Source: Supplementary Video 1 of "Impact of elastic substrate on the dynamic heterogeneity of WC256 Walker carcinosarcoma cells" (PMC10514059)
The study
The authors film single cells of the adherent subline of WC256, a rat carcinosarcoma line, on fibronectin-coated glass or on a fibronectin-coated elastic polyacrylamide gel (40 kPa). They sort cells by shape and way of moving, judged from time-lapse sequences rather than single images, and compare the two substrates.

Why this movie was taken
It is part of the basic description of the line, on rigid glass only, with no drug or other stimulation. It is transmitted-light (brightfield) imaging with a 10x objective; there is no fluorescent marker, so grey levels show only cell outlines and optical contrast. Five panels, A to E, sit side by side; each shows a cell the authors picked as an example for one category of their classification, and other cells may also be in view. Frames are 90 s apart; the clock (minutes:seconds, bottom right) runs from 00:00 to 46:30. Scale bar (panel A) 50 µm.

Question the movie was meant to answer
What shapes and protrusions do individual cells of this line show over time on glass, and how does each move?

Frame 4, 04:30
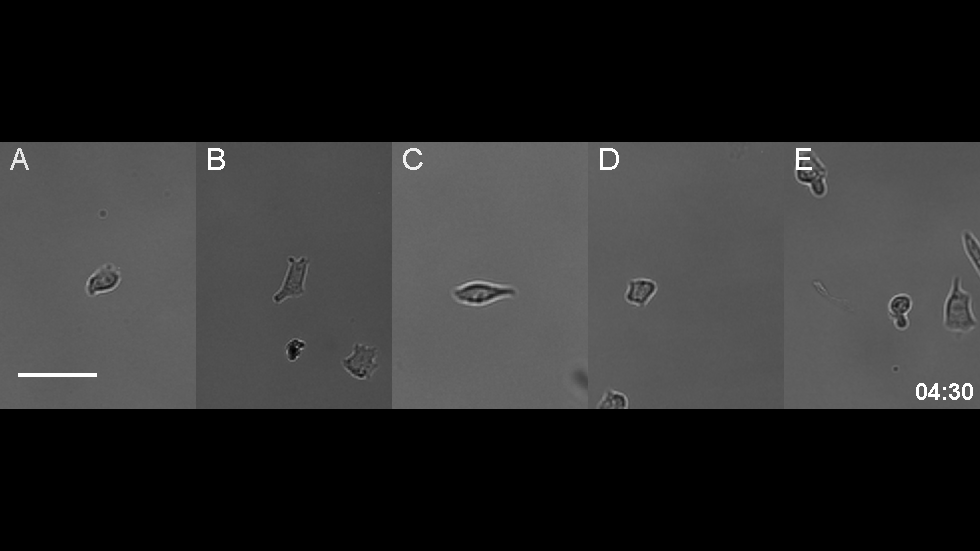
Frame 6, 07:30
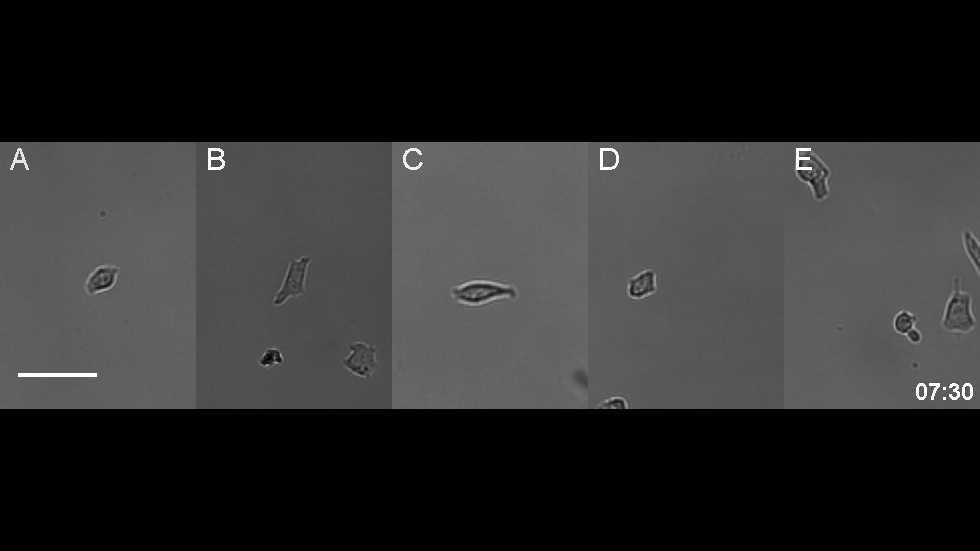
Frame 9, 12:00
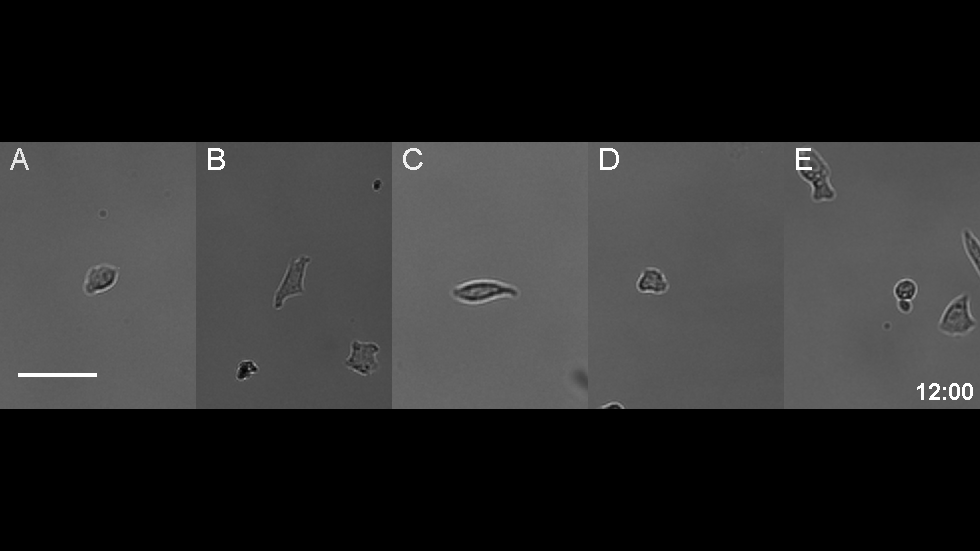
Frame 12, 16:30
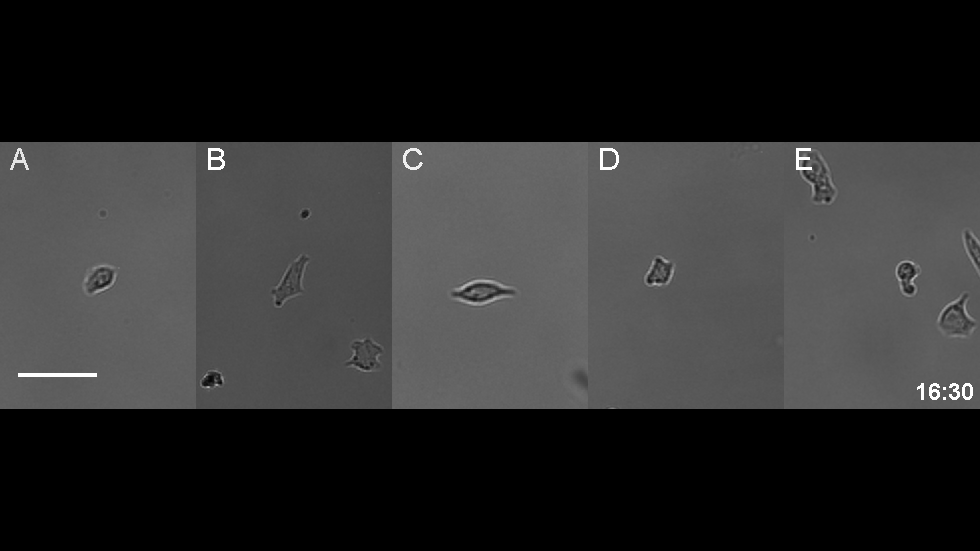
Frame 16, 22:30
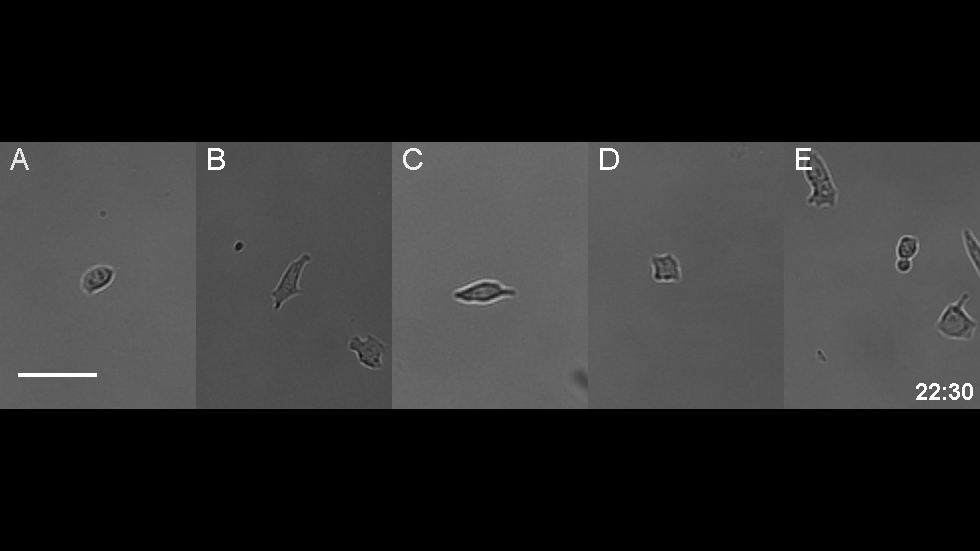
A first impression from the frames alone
Body and rear lobe repeatedly exchange size through a neck that pinches and reopens. Seen: the neck is narrow around 04:30-12:00, thick at 16:30, pinched at 22:30, wide around 27:00-30:00 and pinched at 33:00. The lobe nearly matches the body at 37:30-40:30, shrinks by 45:00, and the neck is gone at 46:30. This is not one uropod steadily retracting. Established: two cortical compartments joined by an opening can exchange cytoplasm unstably when cortical tension differs, as in shape oscillations during cytokinesis or after cortical damage. Inference: the cell may be a slow two-compartment contractile oscillator, with cycles of very roughly 10 min. Too few cycles are visible to call it periodic, and tilting of the cell could mimic some size changes.

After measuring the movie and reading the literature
Neck pulses irregularly; lobe oscillation not shown
One crawling rat tumour cell drags a rear lobe on a neck that narrows and widens irregularly, while the lobe slowly shrinks or refills over tens of minutes; a regular back-and-forth exchange with the cell body was not found, though the test could miss a small one.

What could not be tested comes first. Brightfield at 90 s shows no cortex, myosin or volume, so no mechanism is tested. The test for opposite-phase size change also has low power: it would catch only about half of exchanges of 0.5 um in lobe radius. Everything below concerns one cell.

Panel E is the paper's 'blebbing (amoeboid)' example (Fig 1E). It travels about 83 um in 42 minutes, body and rear lobe together. The neck does narrow and widen: wide near frames 5, 12, 21 and 27, narrow near 11, 15, 25 and 30, in 4 of 5 segmentation settings. The narrow values sit at the halo limit, and the peak gaps of 10.5, 13.5 and 9 minutes are irregular.

The lobe mainly grows: radius 2.88, 3.38 and 4.18 um in three successive blocks, with one fall-and-rise around frame 25 in most settings. Some measurements favour exchange: body and lobe areas are anticorrelated (-0.57), but the cut itself produces that; neck and lobe radius correlate at +0.54, but this drops to +0.28, p 0.15, once the trend is removed. Body and lobe radii, which do not depend on the cut, give -0.17, p 0.38, weakly negative in 5 of 5 settings and significant in none. So oscillation is not supported, but a small exchange is not excluded.

Video 3 holds a longer record of the same cell, identified by eye. Four lobed episodes were measured in all: the lobe shrinks; shrinks and refills; grows (the main movie); shrinks. In the last, the lobe falls from 6.11 to 4.67 um while the body enlarges, as one-way transfer would give. No episode shows two clear cycles. Refilling preceded neck loss and spreading in 2 of 3 neck losses, too few for a rule.

The likeliest reading, about 70%, is ordinary blebbing locomotion with a labile constriction and a drifting trailing lobe (inference). Tilt is the main rival: the cell jumped 16 um backwards in one step, so it is weakly held. The first reader was right that this is not one steadily retracting uropod.

All six source figures were viewed; they show the cell's class and state change, not neck or lobe size. The nearest paper opened, PMC4749172, describes stabilised blebs followed by body advance in a blebbing WC256 subline. What remains new is a one-cell time course of neck and lobe.

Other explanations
1. Slow two-compartment contractile oscillator: about 8%. For: neck changes, area anticorrelation, neck-lobe rho +0.54 before detrending, one fall-and-rise in 2 of 4 episodes. Against: no cut-independent antiphase, irregular gaps, correlation lost on detrending, no episode with two clear cycles. Small or irregular exchange (below about 0.5 um in lobe radius) cannot be excluded.
2. Tilt, height and halo effects explain most of the apparent changes: about 18%. For: the cell moved about 16 um backwards in one 90 s step (f5-6) with neighbours in place, so it is weakly held; narrow-neck widths depend on settings. Against: lobe texture changes in f26-28 and the lobes merge at f32.
3. Pair of cells or late cytokinesis: about 4%. Against: they merge and spread as one cell.
4. Nucleus or organelles entering the lobe in f26-28: possible contributor; untested. It can coexist with the above.

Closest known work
Nearest opened: PMC4749172, blebbing WC256 subline; blebs may be stabilised and the cell body then moves forward. Same line and mode; differs in subline and in having LifeAct. Left as new: only the time course of neck and rear lobe in one cell.
PMC4328143 (opened): stable-bleb zebrafish cells, pear shape from a belt-like cortical constriction; stable shape, other species, confinement.
PMC12148041 (opened): stochastic rear actomyosin waves deform Drosophila fat body cells; no necked rear lobe in passages read.
PMC2705188 (opened): repeated contractions of non-adhering nocodazole-treated cells; drug-induced; cites Paluch 2005 shape oscillations.
PMC6391022 (abstract only): bleb inflation redistributes cytoplasm at constant volume.
Lead from memory, not found: Keller and Eggli 1998, compartmentalization and restriction rings in blebbing Walker cells.

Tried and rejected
Area split at the narrowest cut: biased towards antiphase, f3-4 mis-split. First turning-point routine was buggy and gave empty lists; replaced and shown to find a noiseless 0.5 um sine, but adding measured noise, the correlation test has only 52% power at that amplitude. Neck vs forward speed: rho -0.17 to -0.38, lowest p 0.053; no coupling claimed. Neck width does not predict the next lobe change (rho 0.10, p 0.60). A check used a wrong Video 3 scale (0.82 instead of 0.91 um/px); radii were remeasured in a check. The first 7 frames of Video 3 are identical, counted once. Lobe measured in only 2 of 5 settings at Video 3 f25 and in none at f36.

